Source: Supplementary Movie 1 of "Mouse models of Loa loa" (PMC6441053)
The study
The authors inject infective third-stage larvae (L3) of the human filarial worm Loa loa, taken from wild-caught Chrysops flies, under the skin of several immunodeficient mouse strains and examine what can be recovered months later. They also infuse mice with purified microfilariae and test drug treatments.

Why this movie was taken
It is part of the basic description of worms recovered from one mouse strain. It films Loa males and females in ex vivo culture, all from a single NOD.SCIDγc-/- mouse (lymphopenic, lacking the common gamma chain) 5 months after infection. No drug treatment or fluorescent marker is mentioned for this movie; worms appear pale on a dark background in one round field of view, with no separate panels. The individual worms are not labelled by sex. No clock or labelled scale bar is visible in the supplied frames, and the frame interval and magnification are not stated. Many of the file's frames are duplicates (about 499 distinct of 1495).

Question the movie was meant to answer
What is the appearance and condition of the worms recovered from this mouse, and what, if anything, do they do in culture?

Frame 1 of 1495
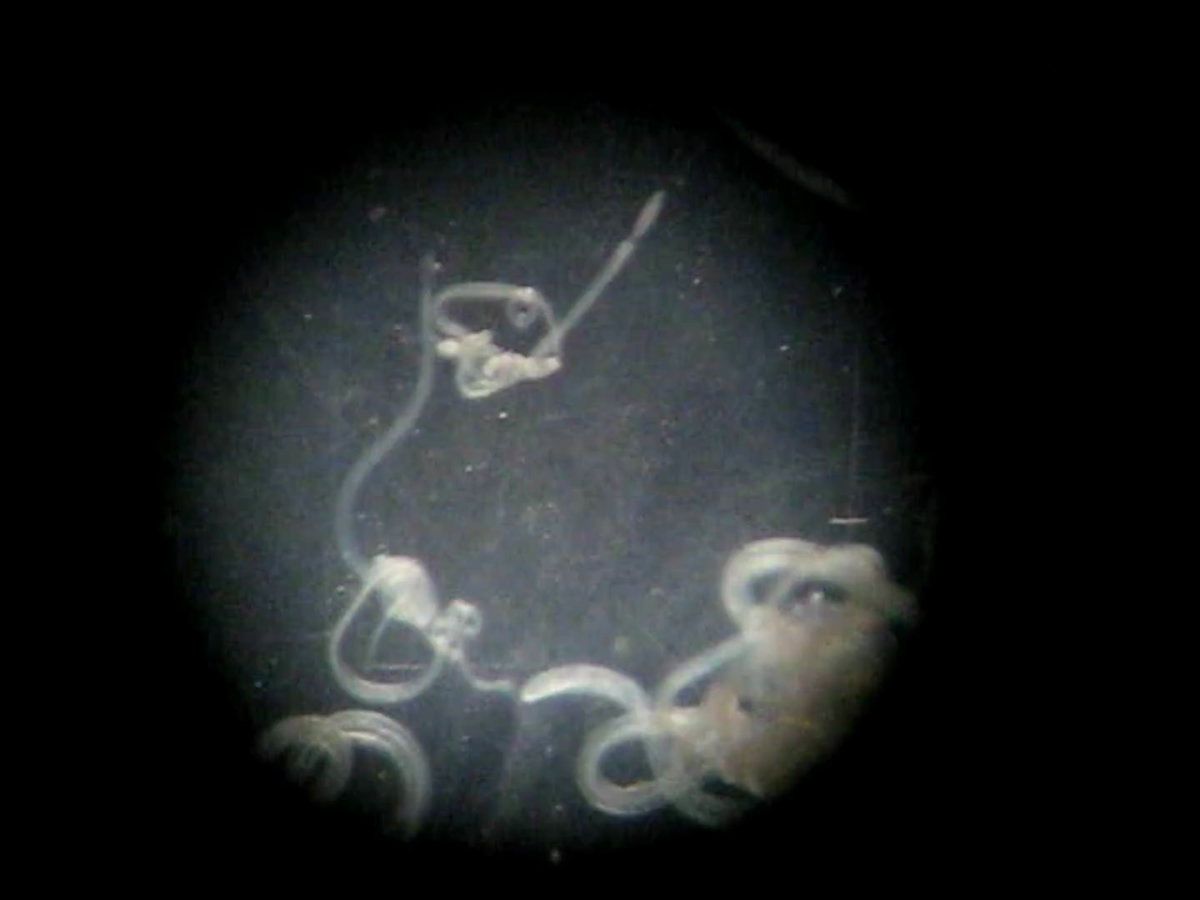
The system is a group of adult-stage Loa loa recovered from one mouse. Each worm is a pressurised tube: a flexible cuticle over longitudinal muscle, surrounding a fluid-filled cavity that holds the gut and gonads. Muscle shortening on one side against that pressure bends the body, and in people such bending carries adults through subcutaneous and fascial tissue. Females are normally longer and thicker than males, their bodies largely filled by paired uteri.

The host lacks T, B and functional NK cells, and without the common gamma chain its cells cannot respond to cytokines such as IL-2, IL-4 and IL-7. Infective larvae have therefore had five months to moult and grow with little adaptive attack. The culture tests whether the resulting worms are intact and motile.

Several long, smooth-bodied worms lie in loops and coils, showing substantial growth. The stouter ones may be female, but width alone does not settle sex. Some loops enter a tan mass, probably adhering host tissue or tangled worms. Two slender worms carry pale, convoluted material, and a fine thread trails from one; these may be gut or reproductive tubes extruded through body-wall damage during recovery, though tight coiling or debris is possible. Curved posture hints at muscle tone, but one frame cannot establish movement.

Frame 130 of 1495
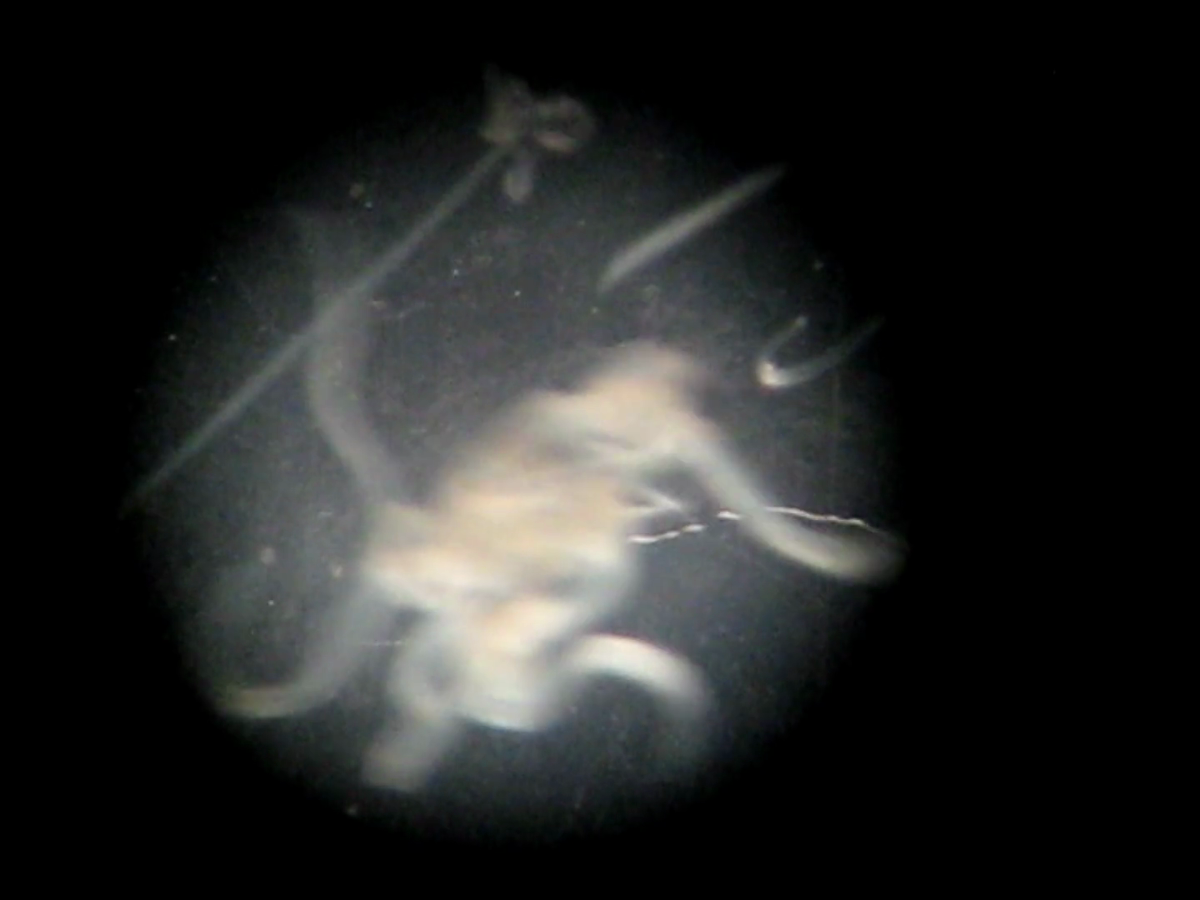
The worms are alive and strongly motile. The long slender worm passes from nearly straight to deep S-shaped bends and back while marks on the dish stay nearly fixed, so its own muscle, not the stage, is reshaping it. In other nematodes, cholinergic motor neurons contract longitudinal muscle on one side while GABA relaxes the other; a similar alternation probably drives these bends.

The stouter worms loop out of the tan mass, straighten to full reach and fold back. Anchored together, they move the whole mass, which turns and ends up in mid-field, blurred by speed or by lifting out of focus. Their combined thrashing probably drags it, though fluid currents may help.

The slender worm's ends separate from both pale knots, so my earlier suggestion that they were its extruded organs looks wrong. The upper knot keeps a straight projecting end and changes shape more modestly; it may be a tightly coiled or damaged worm.

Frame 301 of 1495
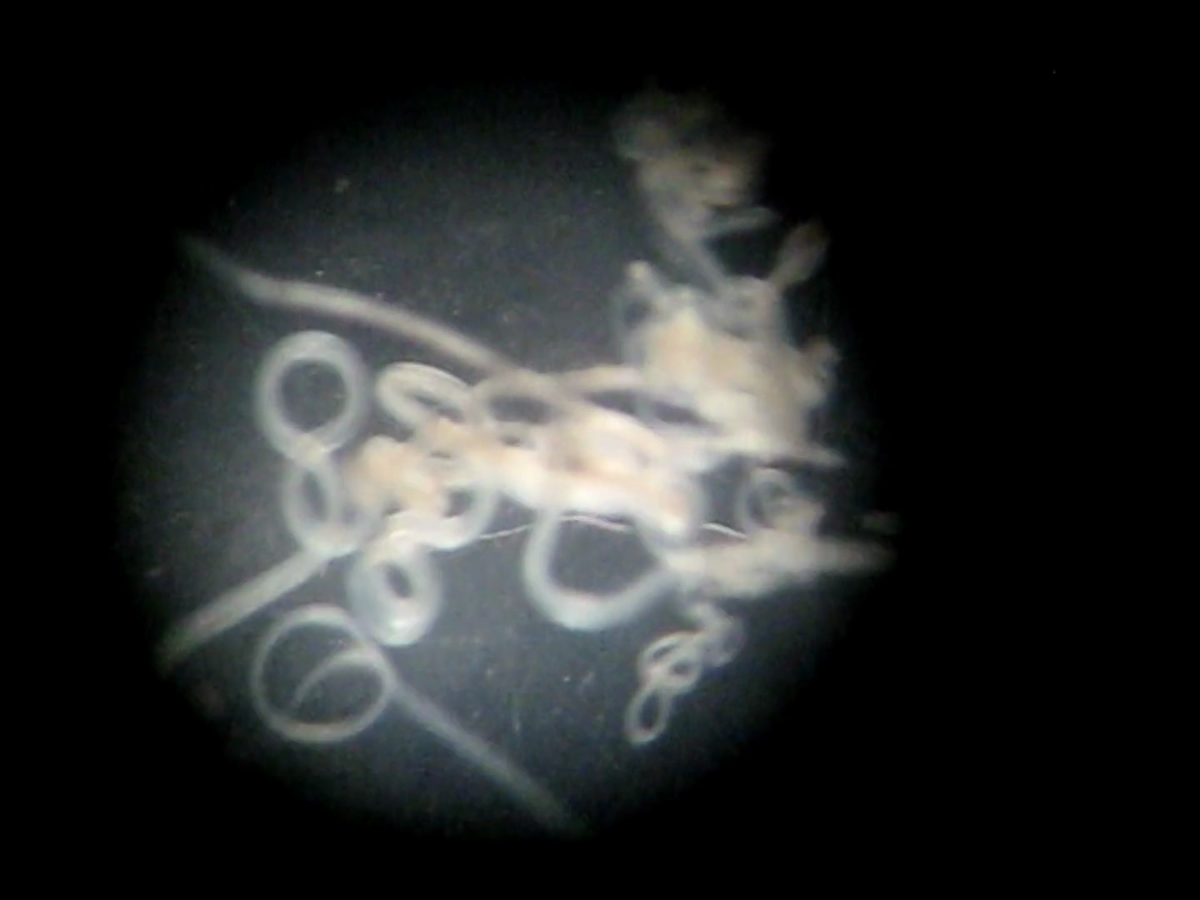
The worms keep thrashing, and the motion draws more of them into one tangle. Stout worms swing from wide loops into S-bends and tight rings and then open out, each on its own schedule, so every worm is probably driven by its own motor circuit. A ring needs contraction along one side of a long stretch of body, whereas an S-bend needs the active side to alternate along the body. Bodies that hold smooth curves without kinking suggest that cuticle and internal pressure are intact.

A second tangle has come into view and now lies against the first, after slender bodies spanned the gap between them. Pulling by these bodies probably helped, though swirling fluid could also carry it. Entanglement alone could explain the gathering, so it is not evidence of mate-seeking.

The tan material now sits in separate clumps, some capping or sleeving worm bodies, which favours adherent host tissue being pulled apart. A slender, knotted body near the stout loops may be a male, but coiling cannot establish sex.

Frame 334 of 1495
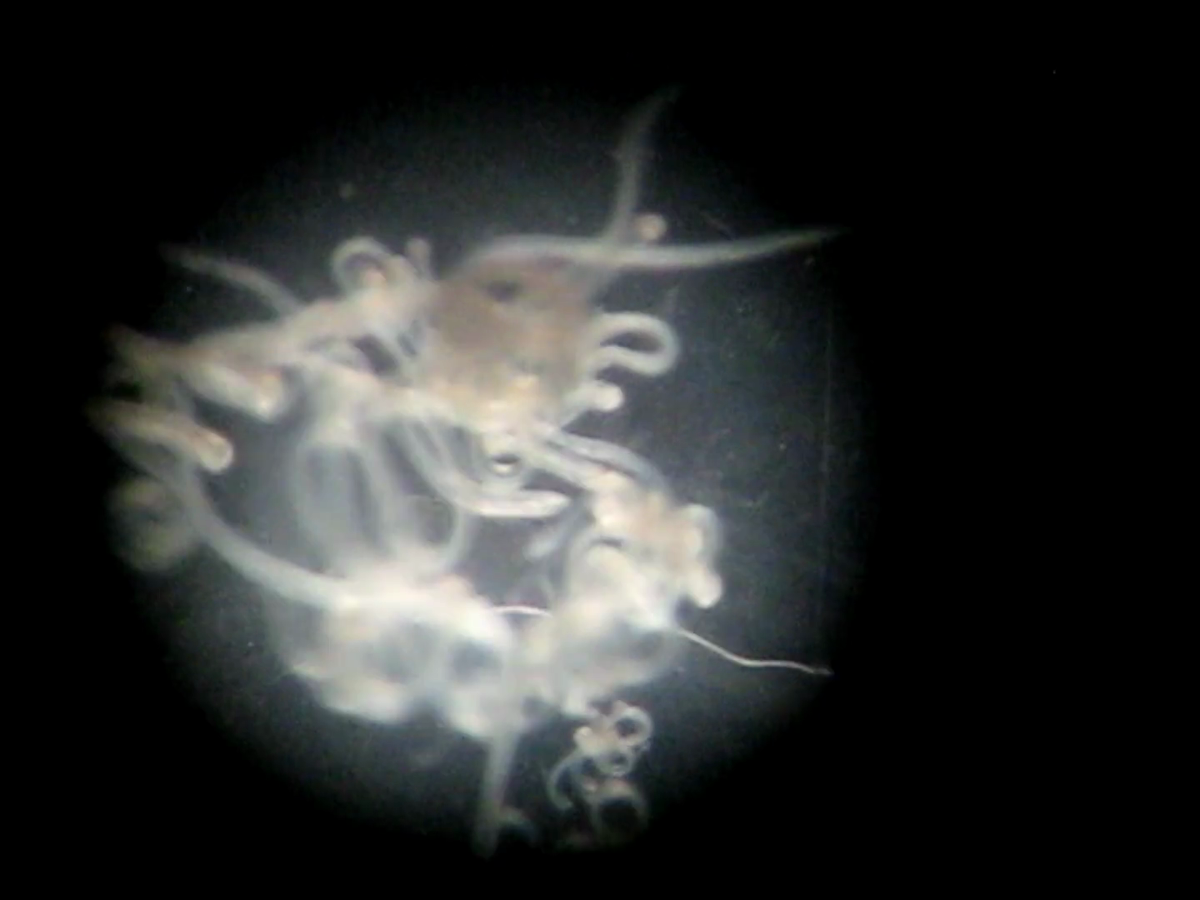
The worms keep switching between tight coils and extended reaches, and their combined bending reorganises the tangle. A stout worm opens its ring into a narrow hairpin, while a slender neighbour draws its broad loop into small rings. Such tight coils probably need strong contraction concentrated over a short body length. Another worm stays almost straight, then sweeps aside, so inactivity is only temporary.

The later rearrangement is faster: bodies line up as stretched strands between the clumps, the tan mass swings inward, and the worms end up around open spaces bridged by several bodies. Pulling across these bridges probably transmits force between worms, though fluid flow or handling could contribute, and blur hides individual attachments. The parallel alignment fits tension and gives no evidence of mating.

A bright hairline beside the tangle drifts only slightly and makes no bends of its own as worms cross it, so it is probably neither worm nor extruded organ, but an inert fibre or a glint along the fluid surface. It is not the thread seen at the start, which trailed from one of the pale knots.

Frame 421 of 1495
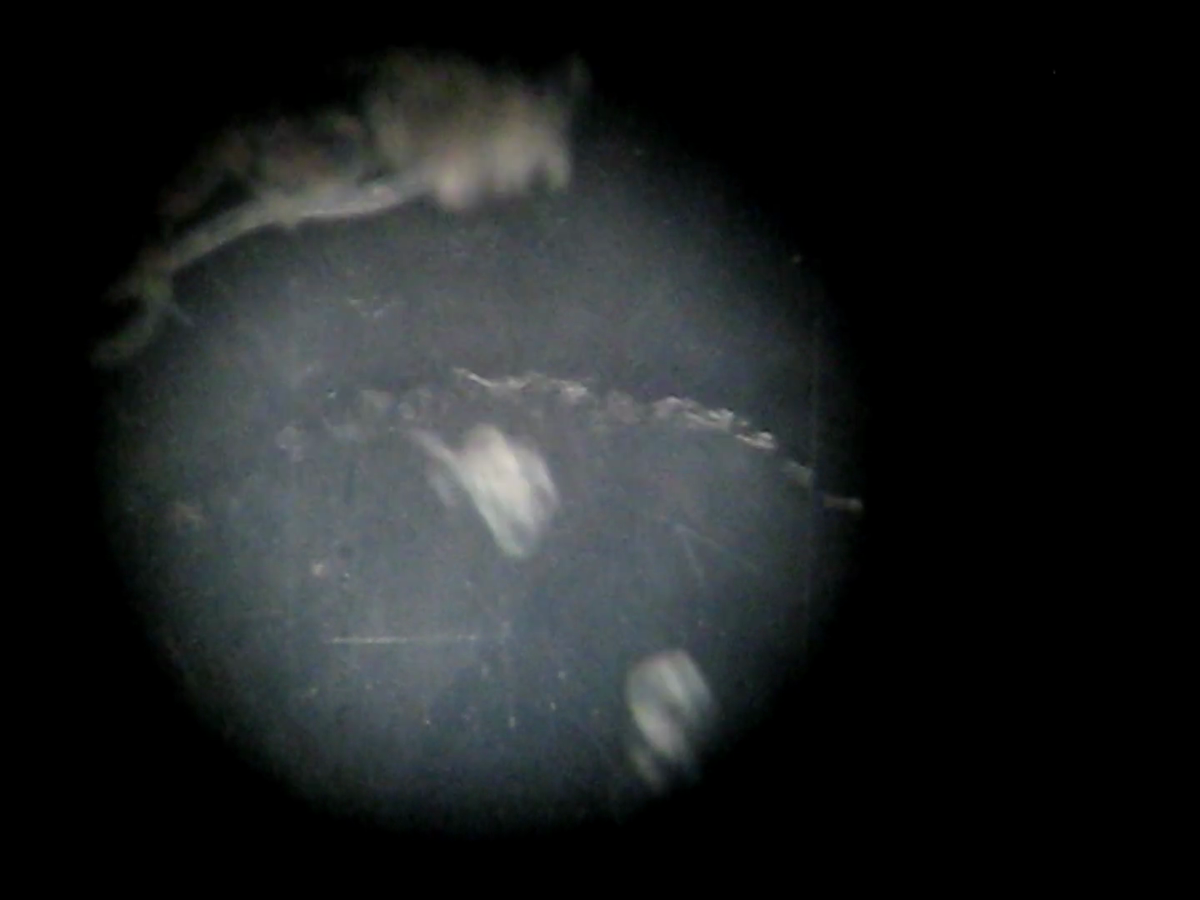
The worms still bend under their own power, but their final shift across the dish looks largely passive. Early on, one long worm beyond the tangle sweeps from a broad arc into an S-bend; later, one body holds a tight, multi-turn ring beside a straight stretch, so contraction is probably controlled region by region. The slender knotted worm first extends a wavy end, then gathers into a compact ball. That favours a living, muscularly coiled worm over an inert or damaged one, though coiling still does not settle sex.

Late in the interval, the tangle, this ball and a second, apparently separate knot all shift the same way while marks on the dish stay put. Unconnected bodies moving together suggest flowing medium or handling, and blur then hides active bending.

The bright hairline breaks into segments and spreads into a ragged band, so a fluid edge or a glint on the dish is likelier than a fibre.

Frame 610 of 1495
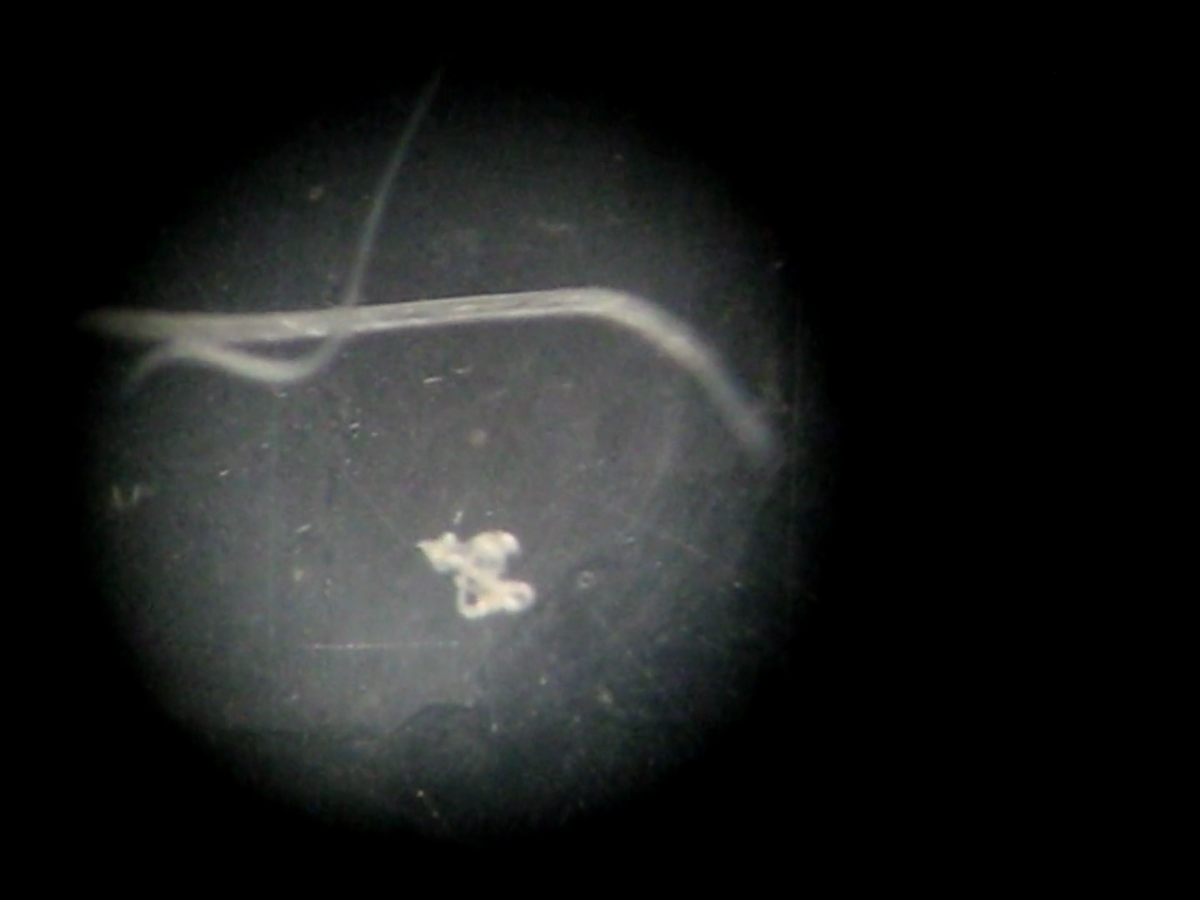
The worms, now free of the tangle, use their full body length, alternating between tight coiling and wide, fast sweeps. They come into view as a fluid edge sweeps past, its bright rim continuous with the earlier hairline, so moving medium or handling probably delivered them and carried the large tangle away. A stout worm opens its hairpin into an S-bend while coils remain at the opposite side; later, long bodies stretch almost straight across the dish, then arc and straighten again. One section blurs into a broad smear while neighbouring stretches stay sharp, so part of a body is whipping sideways rather than the whole dish moving. Contraction is therefore probably both regional and rapid.

The compact ball seen earlier is carried out of view, so its coiling can no longer be judged. The second "knot" that shifted with it opens into a slender worm with a tight coil at one end. A different pale knot enters beside the end of a stout worm. It keeps its convoluted form, shifting and turning as stout bodies sweep against it, so contact probably pushes it. It could be an impaired or tightly coiled worm, or extruded tubes.

Lengthwise streaks in the stout body may be gut or uterine tubes showing through a translucent wall, though parallel bodies could look similar.

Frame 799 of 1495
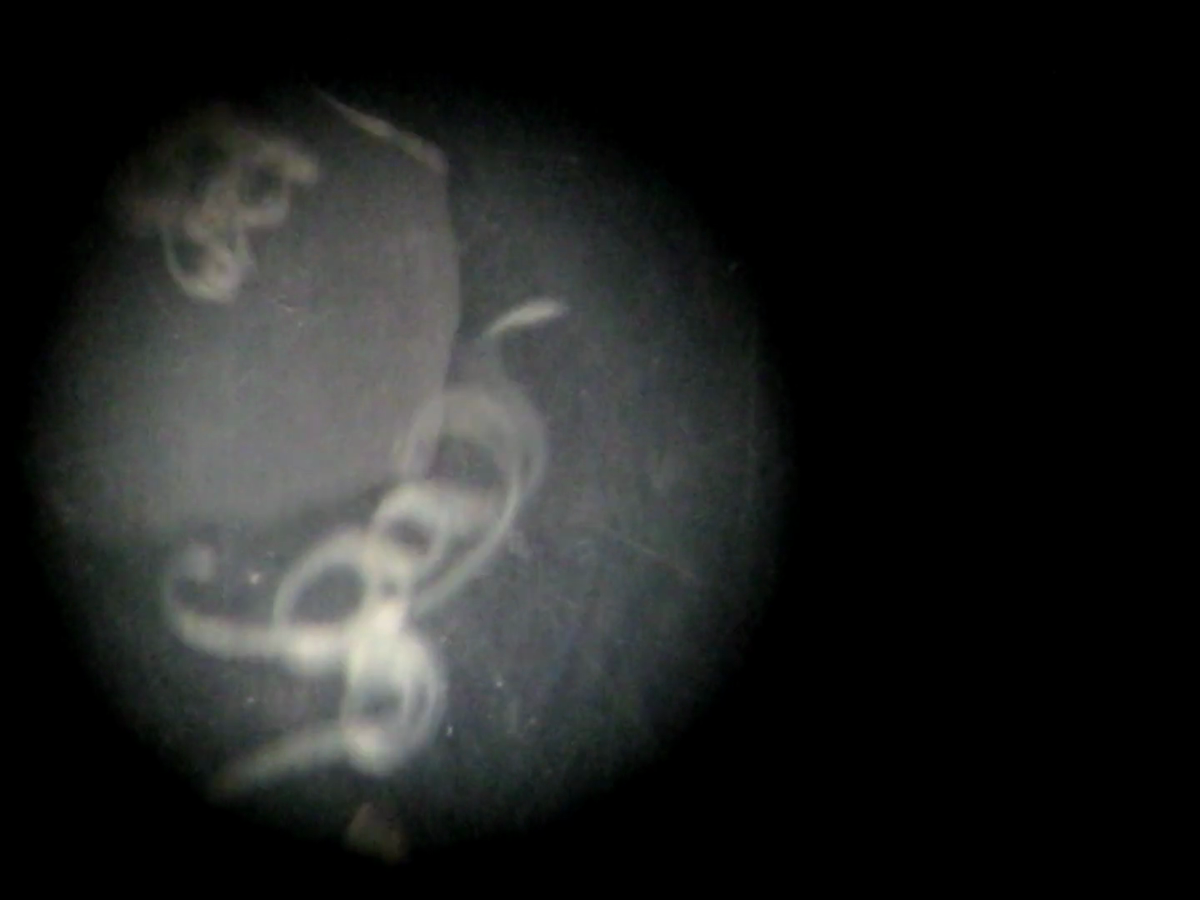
The worms still coil and extend vigorously, but flow or handling probably carries them out of view and back. A stout worm first winds much of its length into a multi-turn spiral while its free end curves, then straightens. Holding a coil while the other end moves again suggests regional control of contraction; the spiral later opens into broader rings.

The field then empties of worms while scratches on the dish stay put, which swimming alone is unlikely to explain. When worms reappear, one group quickly changes from a clump with nearly straight arms into a chain of open loops, so they remain active after displacement, although individual identities are lost. The large tangle also returns at the edge.

The pale knot lengthens and sends slender strands toward the stout worm, then travels beside it before lying apart. That separation argues against extruded organs still attached to this worm, but a coiled, possibly impaired worm or detached tissue both remain possible.

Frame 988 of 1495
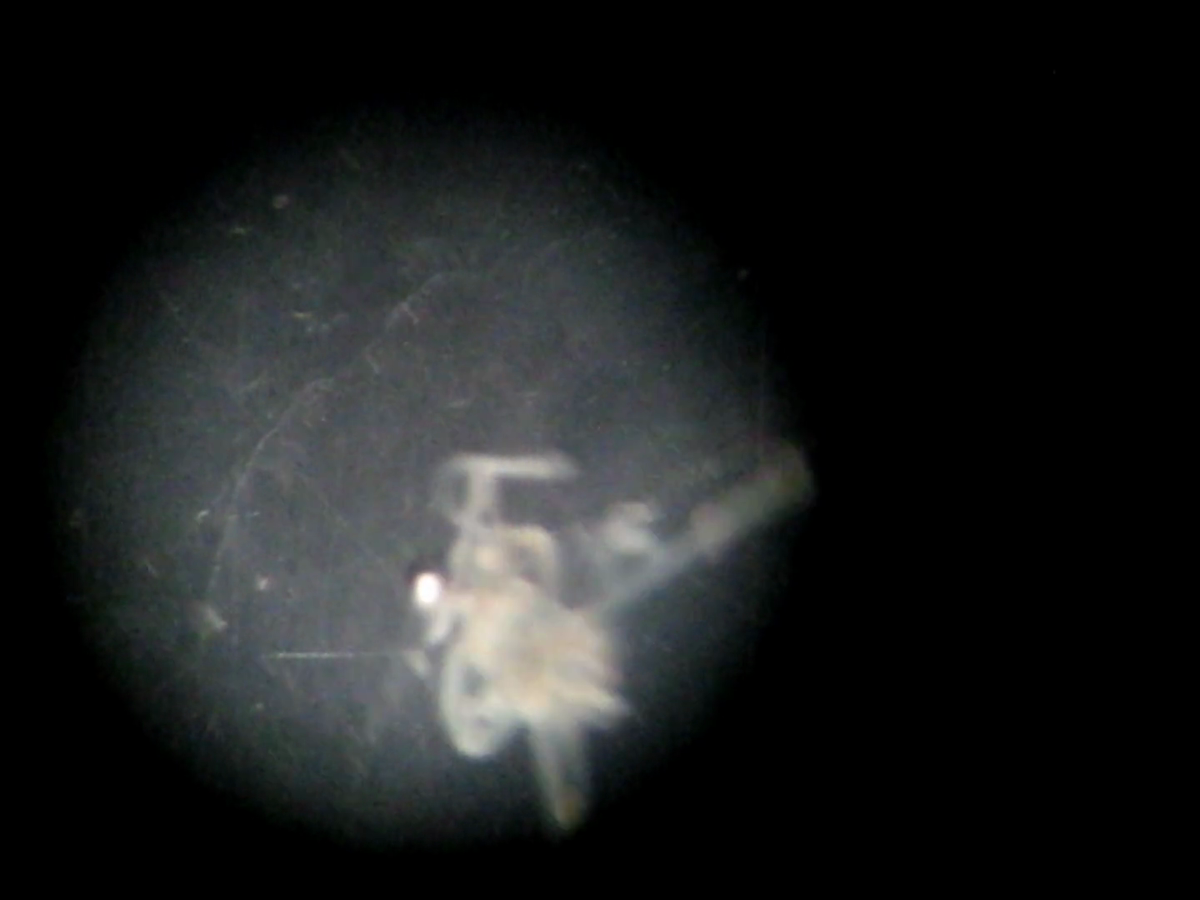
The worms remain vigorous inside the tangle, and while it sits nearly still, individual bodies show the active component clearly. The tangle first shifts in from the edge, and a long body extends from it almost straight beside a tight coil. Once it settles, a stout worm widens a teardrop loop into an S-bend and then a broad hook, so its muscle probably moves zones of contraction along the body while the tangle anchors it. A slender body mainly curls and straightens near its tip. Thin bodies linking a smaller clump change shape as it comes slightly closer, consistent with pulling.

Internal stripes follow the stout worm smoothly around its bends, which strengthens the gut or uterine tube reading; female is likely but unproven, and paired bodies are still possible.

The tangle then jumps abruptly and blurs, together with what is probably an adjacent air bubble, while dish scratches stay fixed. That favours flow or handling over locomotion. The straight, blurred structure beside it is the long slender worm: its hooked tip is still distinct just before the jump blurs it.

